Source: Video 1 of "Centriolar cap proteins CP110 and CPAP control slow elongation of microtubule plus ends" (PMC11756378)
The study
The authors use purified proteins in cell-free assays, together with cryo-electron tomography and work in cultured human cells, to ask how proteins found at the distal ends of centrioles (CP110, CEP97 and CPAP) affect microtubules.

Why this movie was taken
It follows one microtubule before and after addition of CEP97^CP110-GFP, a fusion of human CEP97 (residues 1-650) and CP110 (residues 581-991), used because full-length CP110 aggregates in these assays. There are no cells. Microtubules grow from GMPCPP-stabilized seeds (blue) fixed to the glass, in 15 µM tubulin with 20 nM mCherry-EB3 (gray), a protein that marks growing microtubule ends. The plus end is on the right. After 5 min, CEP97^CP110-GFP (green) is flowed into the chamber with the same tubulin and mCherry-EB3. Single panel, TIRF microscopy, the three colours taken one after another, every 3 s for 10 min; the printed clock runs from 00:00 to 10:00. Scale bar 2 µm.

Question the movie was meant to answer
Where, if anywhere, does the fusion protein appear on the microtubule, and does the behaviour of either microtubule end differ before and after it is added?

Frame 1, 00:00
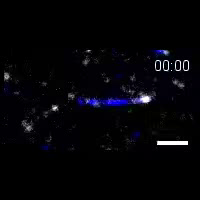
This is a microtubule rebuilt from purified parts. The stabilized seed, about 3.2 µm long, is a template: its GMPCPP is hydrolysed very slowly, so the seed should persist while ordinary GTP-tubulin adds to both ends. Tubulin hydrolyses its GTP after incorporation, so a growing end carries a short cap of not-yet-converted lattice. EB3 recognises that cap, and losing it triggers catastrophe, in which the GDP lattice peels back toward the seed. In assays with purified tubulin, plus ends typically grow faster and undergo catastrophe more often than minus ends (PMC11588424).

The plus end appears to be growing already, since mCherry-EB3 forms a compact, intense accumulation about 1.1 µm beyond the seed's tip, at the end of a dimmer stretch of new lattice. One frame cannot give a growth rate. The minus end has no comparable EB3 accumulation in line with the seed, so it is either not growing or growing too slowly to hold a detectable cap. Weaker EB3 patches along the seed resemble those on the surrounding glass and are probably nonspecific.

The fusion protein is not yet present, so the faint speck in its channel below the seed is background. These first five minutes provide each end's baseline, against which binding and any block, slowing or stabilization can be judged.

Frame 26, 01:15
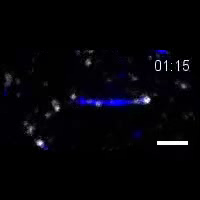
The plus end has gone through a full cycle of dynamic instability before any fusion protein is present: growth, catastrophe, shortening and regrowth. It carries a strong EB3 comet as it advances at about 3.8 µm/min, reaching about 3.1 µm beyond the seed by 00:33, when the comet has begun to narrow. By 00:36 the comet is gone, leaving dim lattice, so the GTP cap has probably been lost. That lattice has depolymerised back to the seed by about 00:42, roughly 20 µm/min, and the stable GMPCPP lattice stops the loss there. A new EB3 comet forms on the seed tip at 00:51, and growth at about 2.8 µm/min has rebuilt about 1.2 µm by 01:15. The similar position of this end at the two times therefore hides a whole cycle.

The minus end is growing too. An EB3 spot appears on its tip at 00:03 to 00:06 and moves outward in line with the seed at about 1.3 µm/min, trailing faint lattice. It passes a stationary, glass-bound EB3 spot at about 00:51 and lies about 1.5 µm from the seed by 01:15. The plus-end catastrophe does not interrupt it, so each end is switching state on its own.

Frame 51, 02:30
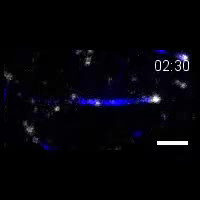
The plus end completes a second catastrophe-and-regrowth cycle. Its EB3 comet keeps advancing at about 2.8 µm/min to roughly 2.1 µm beyond the seed at 01:36, then is lost by 01:39, as expected if the GTP cap has failed. The lattice is essentially gone by 01:42, so about 2 µm peels away within about 6 s. A fresh EB3 patch sits on the seed tip at 01:51. A strong comet then advances about 1.7 µm by 02:30, roughly 2.4 µm/min, so catastrophes that return to the seed and prompt regrowth are normal here without the fusion protein.

The minus end grows through this whole cycle. Its weaker EB3 spot brightens from about 01:39 and moves outward in line with the seed at about 1.5 µm/min, reaching nearly 3 µm by 02:18, with faint lattice spanning the distance behind it. Its EB3 then dims as its advance slows, so the cap is probably shrinking, but the lattice has not visibly shortened. The two ends evidently switch state independently, and the minus end runs longer between catastrophes.

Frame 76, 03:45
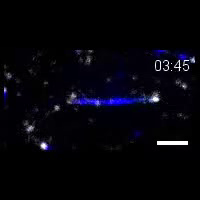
Both ends now go through catastrophe and regrowth without the fusion protein, at slightly different times. The plus end grows on at about 2.2 µm/min, with its EB3 comet uneven in brightness, and reaches roughly 2.5 µm beyond the seed by 02:51. The comet fades at 02:54 and the lattice is gone by 02:57, so it was lost at 25 µm/min or faster, as expected when an exposed GDP lattice peels apart. A strong new comet on the seed tip at 03:12 then advances at about 3 µm/min, to about 1.7 µm by 03:45.

The minus end still lengthens, though only at about 0.7 µm/min, and by 03:06 a renewed EB3 spot lies about 3.4 µm from the seed. The earlier dimming was therefore not lasting cap loss. That EB3 fades by 03:12, and the whole extension has disappeared by 03:18. A new EB3 comet, in line with the seed and separate from the glass-bound spot beside it, marks regrowth on the minus tip at 03:24 and moves outward at about 1.5 µm/min, rebuilding about 0.5 µm by 03:45. The baseline is therefore growth, collapse and prompt regrowth at both ends, so later suppression could be judged at either one.

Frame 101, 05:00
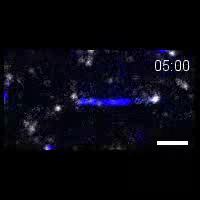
The plus end completes one more cycle just before the fusion protein is due. It grows at about 3 µm/min to roughly 2.9 µm beyond the seed by 04:09, still with a strong EB3 comet. The comet has faded by 04:12 with most of the lattice still in place, and by 04:15 that lattice is gone, so nearly 3 µm can be lost within a few seconds. New EB3 sits on the seed tip at 04:24, about 9 s after the seed was bared. Regrowth at about 2.6 µm/min has rebuilt about 1.7 µm by 05:00, although the end now overlaps a glass-bound EB3 spot, so its brightness is a poor guide to cap size.

The minus end grows only briefly. Its EB3 comet dims after about 03:48 with some 0.6 µm of lattice built, reappears weakly near 04:15 about 0.8 µm from the seed, and the extension is lost by 04:36. It has not visibly regrown by 05:00. The EB3 that remains beside it is an off-axis, glass-bound spot. Shorter runs and longer pauses at the minus end are therefore part of the baseline.

No fusion protein is detectable on the microtubule; the grainier background at 05:00 is not evidence of its arrival.

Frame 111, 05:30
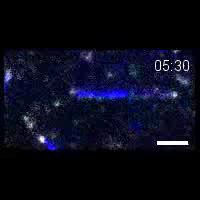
The plus end keeps growing across the planned time of fusion-protein addition and may now be capturing its first CEP97^CP110-GFP. Its EB3 comet advances at about 2.9 µm/min, unchanged from baseline, taking the lattice from about 1.7 to 3.0 µm beyond the seed with no catastrophe, so there is no block so far. The comet drops out of view at 05:12 but is back, slightly farther out, at 05:15; the free end was probably lifted off the glass for a moment by the solution exchange, since a collapse could not be rebuilt in 3 s. From about 05:27 the comet becomes dimmer, and at 05:27 and 05:30 the tip carries a slight fusion-protein tint. That could mean binding at the growing tip, with fewer EB3 sites or a shrinking cap. However, a similar, weaker signal appears in the background and at some glass-bound spots, probably from protein arriving in solution, and comets faded like this before catastrophes in the baseline. Persistence of a compact signal at the tip would be the test.

The minus end shows no clear regrowth. The EB3 spot beside it shifts with the glass-bound spots, so its closer alignment with the seed probably reflects an offset between channels. No distinct fusion-protein spot is visible there.

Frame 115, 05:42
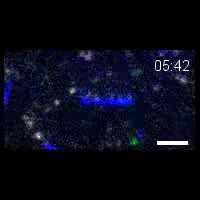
The plus end loses its whole extension just as the fusion protein begins to arrive. About 3 µm of EB3-marked lattice reaches the tip at 05:30, but little or none is detectable at 05:33 and the seed is bare by 05:36. The fading comet therefore did precede catastrophe. The loss looks abrupt, but the collapse at 04:12 to 04:15 was equally so, and brain microtubules in other assays shorten at about 40 µm/min (PMC4933209). Together with a length and growth time close to those of earlier cycles, this makes an ordinary catastrophe sufficient. Triggering by the protein, or breakage during solution exchange, is possible but not needed. The tip's fusion-protein tint did not persist; if it was binding, it did not stabilize the end.

CEP97^CP110-GFP is now clearly in the chamber: a compact spot appears off the microtubule at 05:33 and is brighter at 05:42, probably protein stuck to glass. Neither end holds a distinct spot. Weak EB3 at the plus tip at 05:39 does not become a comet, but baseline restarts took 9 to 15 s, so this is not yet a block.

At 05:42 the seed shifts while the EB3 spot near its minus end stays with the glass-bound spots, supporting nonspecific binding and warning that the channels are offset.

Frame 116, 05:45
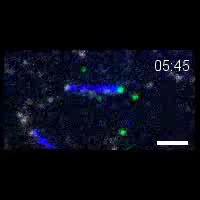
CEP97^CP110-GFP has probably just bound the plus end. Its first distinct spot on this microtubule appears at the seed's bare plus tip, where none was visible 3 s earlier. The protein could therefore be recognising features exposed at a plus end, such as the end-facing surface of tubulin, without needing a growing extension. The minus end and seed shaft lack a comparable spot, but several other spots lie off the microtubule, so one glass-bound particle landing there by chance remains possible. Persistence at the tip would argue against that.

No EB3 comet or new lattice extends beyond this spot. The end was already bare before the spot appeared, by 9 to 12 s, about the time at which earlier cycles restarted. A block to regrowth is therefore possible but untested.

The EB3 spot now overlying the minus tip is not good evidence of a cap there. It is the same off-axis spot that stayed still while minus-end lattice grew and collapsed beside it in the baseline, and it overlaps the seed only because the EB3 image is offset from the seed in this frame.

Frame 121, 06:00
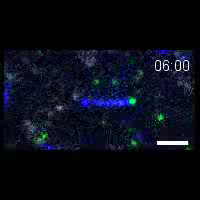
CEP97^CP110-GFP now looks stably bound to the plus end, and that end has stopped its normal cycle. The compact signal stays on the seed's plus tip from 05:45 to 06:00, so the protein probably dissociates slowly or is replaced as fast as it leaves. Moving with the seed during the field shift at 06:00 adds little, since glass-bound particles shift too. The slight outward offset then probably comes from that drift, not growth.

No EB3 comet or new lattice forms at this end, which has been bare since 05:36. In the baseline, EB3 usually reappeared within about 15 s of collapse, so a pause of 24 s begins to favour a block, perhaps because the protein covers the surface where tubulin would add. A chance delay is not excluded.

The minus end carries no fusion protein. The EB3 beside it keeps its spacing from a glass-bound spot and does not advance, so minus-end growth is not evident, but that inactivity began before the protein arrived.

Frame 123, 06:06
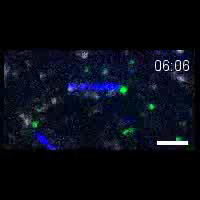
The plus end stays arrested, with CEP97^CP110-GFP stably held on it. The spot sits directly on the seed's plus tip at 06:03, when the channels align best, so its outward offset at 06:00 was drift, as suspected. Measured against a glass-bound fusion-protein spot, it advances by less than about 0.1 µm in 6 s; growth at the baseline rate would have carried a tip-tracking protein 0.25 to 0.3 µm.

No EB3 comet forms beyond it. The end has now been bare for about 30 s, at least twice the usual baseline restart time, which strengthens the case for a block, probably by covering the site where tubulin adds. Because the seed cannot readily depolymerise, this does not show whether the protein also stabilizes GDP lattice.

The minus end shows no growth. EB3 appears on its tip at 06:06 only after a field shift offsets the channels, and its spacing from glass-bound EB3 is nearly unchanged.

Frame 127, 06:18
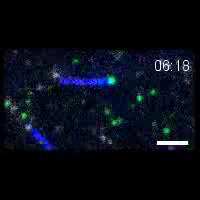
The plus end remains blocked, with CEP97^CP110-GFP still on the seed's tip 33 s after it arrived. The bound spot keeps its distance from a glass-bound fusion-protein spot to within about 0.1 µm over these 12 s, whereas baseline growth would have added 0.5 to 0.6 µm. No EB3 comet forms, and the end has now been bare for about 42 s, nearly three times the usual restart time. A particle stuck to the glass there by chance would also stay put, but it should not stop the lattice growing past it, so binding to the tip itself fits better.

The minus end has no fusion protein and still shows no growth: its EB3 spot keeps a constant spacing from glass-bound EB3, so the apparent gap from the seed reflects channel offset.

On the neighbouring seed, EB3 appears at one tip at 06:15 and remains at 06:18. That may be a growth restart, which would mean tubulin is still assembly-competent, but its advance is not yet visible.

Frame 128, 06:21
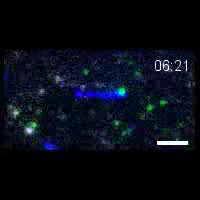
The plus end stays blocked, with CEP97^CP110-GFP still bound 36 s after it arrived. The field jumps between the sequential exposures, so the fusion protein now looks set back from the seed's tip. However, its spacing from three glass-bound fusion-protein spots changes by no more than about 0.1 µm, so it has probably not slid inward. Three seconds is too short to test growth alone, but no EB3 comet forms where the displaced tip should lie, and the end has been bare for about 45 s. The weak EB3 streak beside the seed is probably low-level binding along its lattice, displaced by the same jump, rather than new assembly.

The minus end still lacks fusion protein, and its nearby EB3 spot keeps its spacing from glass-bound EB3.

On the neighbouring seed, tip EB3 brightens and moves perhaps 0.1 µm outward relative to glass-bound EB3. That strengthens the case for a growth restart there, and so for a local block here, but the step is close to measurement error.

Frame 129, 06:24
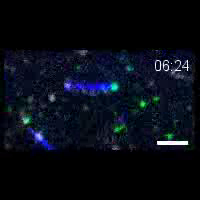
CEP97^CP110-GFP remains stably bound to the blocked plus end, 39 s after arriving. It is back on the seed's tip at 06:24, supporting the earlier view that the apparent set-back was channel offset, not inward sliding. Its spacing from the two nearest glass-bound fusion-protein spots changes by less than 0.1 µm. No EB3 comet or new lattice extends beyond it, although this end has now been bare for about 48 s. Weak EB3 still runs parallel to the seed, now displaced to its other side, as expected for sparse lattice binding seen through shifting channels.

EB3 now overlaps the minus tip, but it keeps its spacing from glass-bound EB3, so this is not evidence of regrowth. That end still lacks fusion protein.

On the neighbouring seed, EB3 now overlaps the shaft but has not measurably advanced relative to glass-bound EB3. The growth restart suggested there is therefore weaker than I stated, and the evidence for a block rests mainly on this microtubule's own baseline.

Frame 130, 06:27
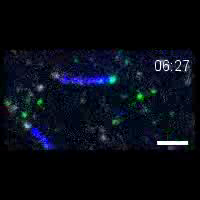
CEP97^CP110-GFP still holds the plus end blocked, 42 s after it arrived. The bound spot keeps its spacing from the two nearest glass-bound fusion-protein spots to within about 0.1 µm, and the end has now been bare for about 51 s. A faint EB3 patch appears just inside the plus tip, about where the channel offset would place EB3 at the end. It could be a trace of tip binding, but it is far weaker than a baseline comet and may only be part of the sparse lattice signal.

Off the microtubule, one fusion-protein spot appears and another fades within these 3 s. Some glass contacts are therefore brief, and the tip spot's much longer persistence suggests firmer binding, although other glass-bound spots also last.

The minus end remains unbound. Its EB3 now seems to lie beyond the seed, but it and the neighbouring seed's EB3 both move with glass-bound EB3, so neither shows growth.

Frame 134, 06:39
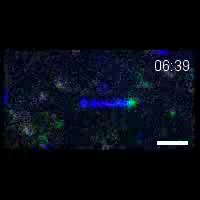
CEP97^CP110-GFP stays attached to the plus end and that end remains arrested, 54 s after binding and about 63 s after it was last seen to carry lattice. The bound spot keeps its spacing from a glass-bound fusion-protein spot to within about 0.1 µm over these 12 s, when baseline growth would have added 0.5 to 0.6 µm. No EB3 comet or extension forms, and the bare period is now about four times the usual restart delay, so a block, probably by covering the site where tubulin adds, is better supported than chance.

A large field jump at 06:39 carries the seed and fusion protein together but leaves EB3 behind. A comet could therefore be displaced, yet none is visible where that offset would place it.

The minus end still has no fusion protein. The EB3 beside it now seems far from the seed, but glass-bound EB3 is displaced similarly, so this shows neither growth nor release. The neighbouring seed has largely left view and no longer serves as a comparison.

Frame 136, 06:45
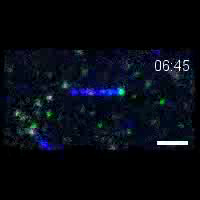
CEP97^CP110-GFP still holds the plus end in its arrested state, now 60 s after binding and about 69 s after this end last carried lattice. The bound spot keeps its spacing from glass-bound fusion-protein spots to within about 0.1 µm, while baseline growth would have added 0.25 to 0.3 µm. Channel alignment largely recovers by 06:42, allowing a fairer check at the tip: the fusion protein overlaps the seed's end and no EB3 comet or extension lies beyond it. The weak EB3 patch on the seed shaft holds its position, as sparse lattice binding would.

The minus end has no distinct fusion-protein spot. Its nearby EB3 returns close to the tip but keeps its spacing from glass-bound EB3, so neither regrowth nor new binding is evident.

At 06:42, bright EB3 overlaps two seeds at the field's edges. EB3 is therefore probably still available to bind, but one frame cannot show those ends growing.

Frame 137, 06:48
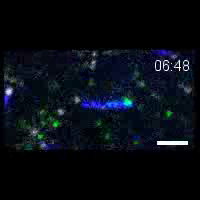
CEP97^CP110-GFP stays bound to the blocked plus end, 63 s after it arrived and about 72 s after that end last carried lattice. The spot now looks slightly off-axis and inside the seed's tip, but glass-bound fusion-protein spots move almost as it does, leaving no more than about 0.1 µm of change along the microtubule. The set-back is therefore channel offset again, not inward sliding. Seed and EB3 shift by nearly the same amount this time, so a comet should still lie close to the tip. None does, and no lattice extends past the bound protein, although 3 s is too short to test growth by itself.

The minus end still lacks fusion protein, and the EB3 beside it keeps its spacing from glass-bound EB3, so regrowth is not evident.

Bright EB3 again sits at the tip of a seed at the field's edge. EB3 therefore still seems available, making its loss an unlikely reason for the missing comet, though growth there cannot be followed.

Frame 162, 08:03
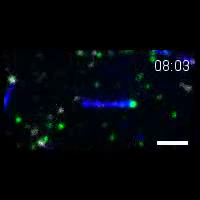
CEP97^CP110-GFP keeps the plus end capped and blocked for longer than chance delays would explain. It has been bound for 2 min 18 s, and the end has been bare for about 2 min 27 s, some ten times the usual restart delay. Over these 75 s the spot keeps its spacing from glass-bound fusion-protein spots to within about 0.1 µm, whereas baseline growth would have added about 3 µm. No comet or extension appears past it, so the protein probably occupies the surface where tubulin adds, dissociating slowly or being replaced in place. A much weaker fusion-protein signal also lies on the seed about 0.6 µm inside the tip, perhaps sparse lattice binding.

The minus end still binds no fusion protein and shows no regrowth: its nearby EB3 keeps the same spacing from glass-bound EB3. That makes a glass contact more likely than a cap, and since this end stalled before the protein arrived, its inactivity cannot be credited to it.

On a neighbouring seed, an EB3-marked end advances at about 1 µm/min from 06:48 to about 07:12, so tubulin still assembles in this chamber. It then stalls at a spot of EB3 and weak fusion protein that was already there, and the fusion signal brightens by 07:51. That spot is more likely on the glass than a tip capture, and the end's polarity is unknown.

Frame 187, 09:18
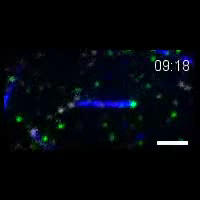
The minus end restarts growth while the plus end stays blocked, so CEP97^CP110-GFP appears to act locally at the end it occupies. New EB3 appears on the seed's minus tip at 08:33, stays there for about 15 s as it brightens, then moves outward at about 1.3 µm/min from 08:51. By 09:18 it lies about 0.7 µm from the seed with dimmer lattice behind it, while the older off-axis EB3 spot stays put, supporting its reading as a glass contact. This growth falls within the minus end's own baseline range of about 1.1 to 1.5 µm/min, so tubulin and EB3 remain competent and the protein does not measurably slow this end.

The fusion protein has now held the plus tip for 3 min 33 s without any comet or extension beyond it. The minus end has no distinct spot, so the protein probably recognises a surface exposed only at plus ends.

On the neighbouring seed, EB3 moves beyond the fusion-protein spot by about 08:24 and faint lattice follows. That spot is therefore not capping the end, and probably lies on the glass or on the lattice side.

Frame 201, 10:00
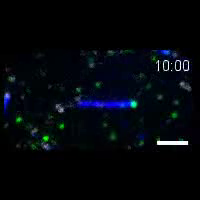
The minus end keeps growing while the plus end stays capped, so by the end of the movie CEP97^CP110-GFP blocks only the end it occupies. Minus-end EB3 advances almost 0.9 µm in 42 s, roughly 1.2 µm/min, and by 10:00 faint lattice links it to the seed about 1.6 µm behind. It merges with the older EB3 spot around 09:39, then separates on its outer side while that spot stays put, again as a glass contact would. The overlap makes any change in speed or cap size hard to judge.

The fusion protein has now held the plus tip for 4 min 15 s, with no EB3 comet or new lattice beyond it, although baseline growth could have added about 2 µm in this interval alone. Tubulin and EB3 are clearly still available, so the protein probably covers the plus-end surface where tubulin adds. An engineered protein that caps exposed β-tubulin likewise stops plus ends while minus ends grow (PMC11588424). This microtubule cannot show whether the fusion protein also stabilizes GDP lattice, because it sits on a seed that hardly depolymerises.

On the neighbouring seed, the new lattice is gone by about 09:42 and EB3 marks the seed's own tip again, but the fusion-protein spot there stays in place, as a glass-bound particle would.

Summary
GTP-tubulin adds to both ends of a stabilized seed. EB3 marks the GTP cap, whose loss lets the new lattice collapse. Before the fusion protein arrived, the plus end grew at about 2.2 to 3.8 µm/min to 2 to 3 µm, and had collapsed to the seed by 00:42, 01:42, 02:57 and 04:15, restarting 9 to 15 s later each time. The minus end grew more slowly, at about 1.1 to 1.5 µm/min for most of its first run, from 00:06 to about 3.4 µm at 03:06. It collapsed by 03:18, partly regrew from 03:24, and was bare by 04:36. The plus end reached 3.0 µm by 05:30, but was bare at 05:36 as the fusion protein arrived. CEP97^CP110-GFP appeared on the seed's bare plus tip at 05:45 and stayed there until 10:00. No EB3 comet or lattice formed beyond it. The minus end restarted at 08:33 and extended about 1.6 µm by 10:00. The protein therefore probably covers the surface where tubulin adds at plus ends, leaving the minus end free.

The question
The movie answers this clearly for this microtubule. CEP97^CP110-GFP appears at the plus end (05:45; still there at 06:18, 06:39 and 10:00), with no lasting spot at the minus end and only a much weaker signal on the shaft, about 0.6 µm inside the plus tip. The plus end switches from repeated growth and collapse (00:00 to 05:30) to more than 4 min without detectable growth. The minus end is not blocked: from 08:51 it grows at about 1.0 to 1.3 µm/min, close to its own baseline. Its earlier pause began before addition, so it cannot be credited to the protein. The generality of the effect and the binding mechanism remain open, because this is one microtubule without a buffer-only control.

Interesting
First, the protein settled on a bare GMPCPP seed tip, without a visible EB3 comet. It may recognise the exposed plus-end face rather than a growing cap, as an engineered β-tubulin-capping protein does (PMC11588424). I am moderately sure. Offering it to seeds without free tubulin or EB3, and separately to growing and GDP-lattice ends, would test this.

Second, the plus end lost about 3 µm of lattice between 05:30 and 05:36, just as the protein arrived. Brief binding or flow could have triggered this, but the length, the growth time and the speed of collapse resemble those of the baseline cycles, so chance timing is the simpler reading. Buffer-only exchange, imaged faster, would separate these.

Third, the tip spot was nearly at its later brightness in its first frame and lasted 4 min 15 s. It may have arrived as several molecules together, although display saturation limits this comparison. Whether the same molecules stay or exchange is unknown, as is how many are needed to block. Photobleaching the spot would test exchange. Bleaching steps at low dose could count molecules, and washout would show whether growth resumes when they leave.

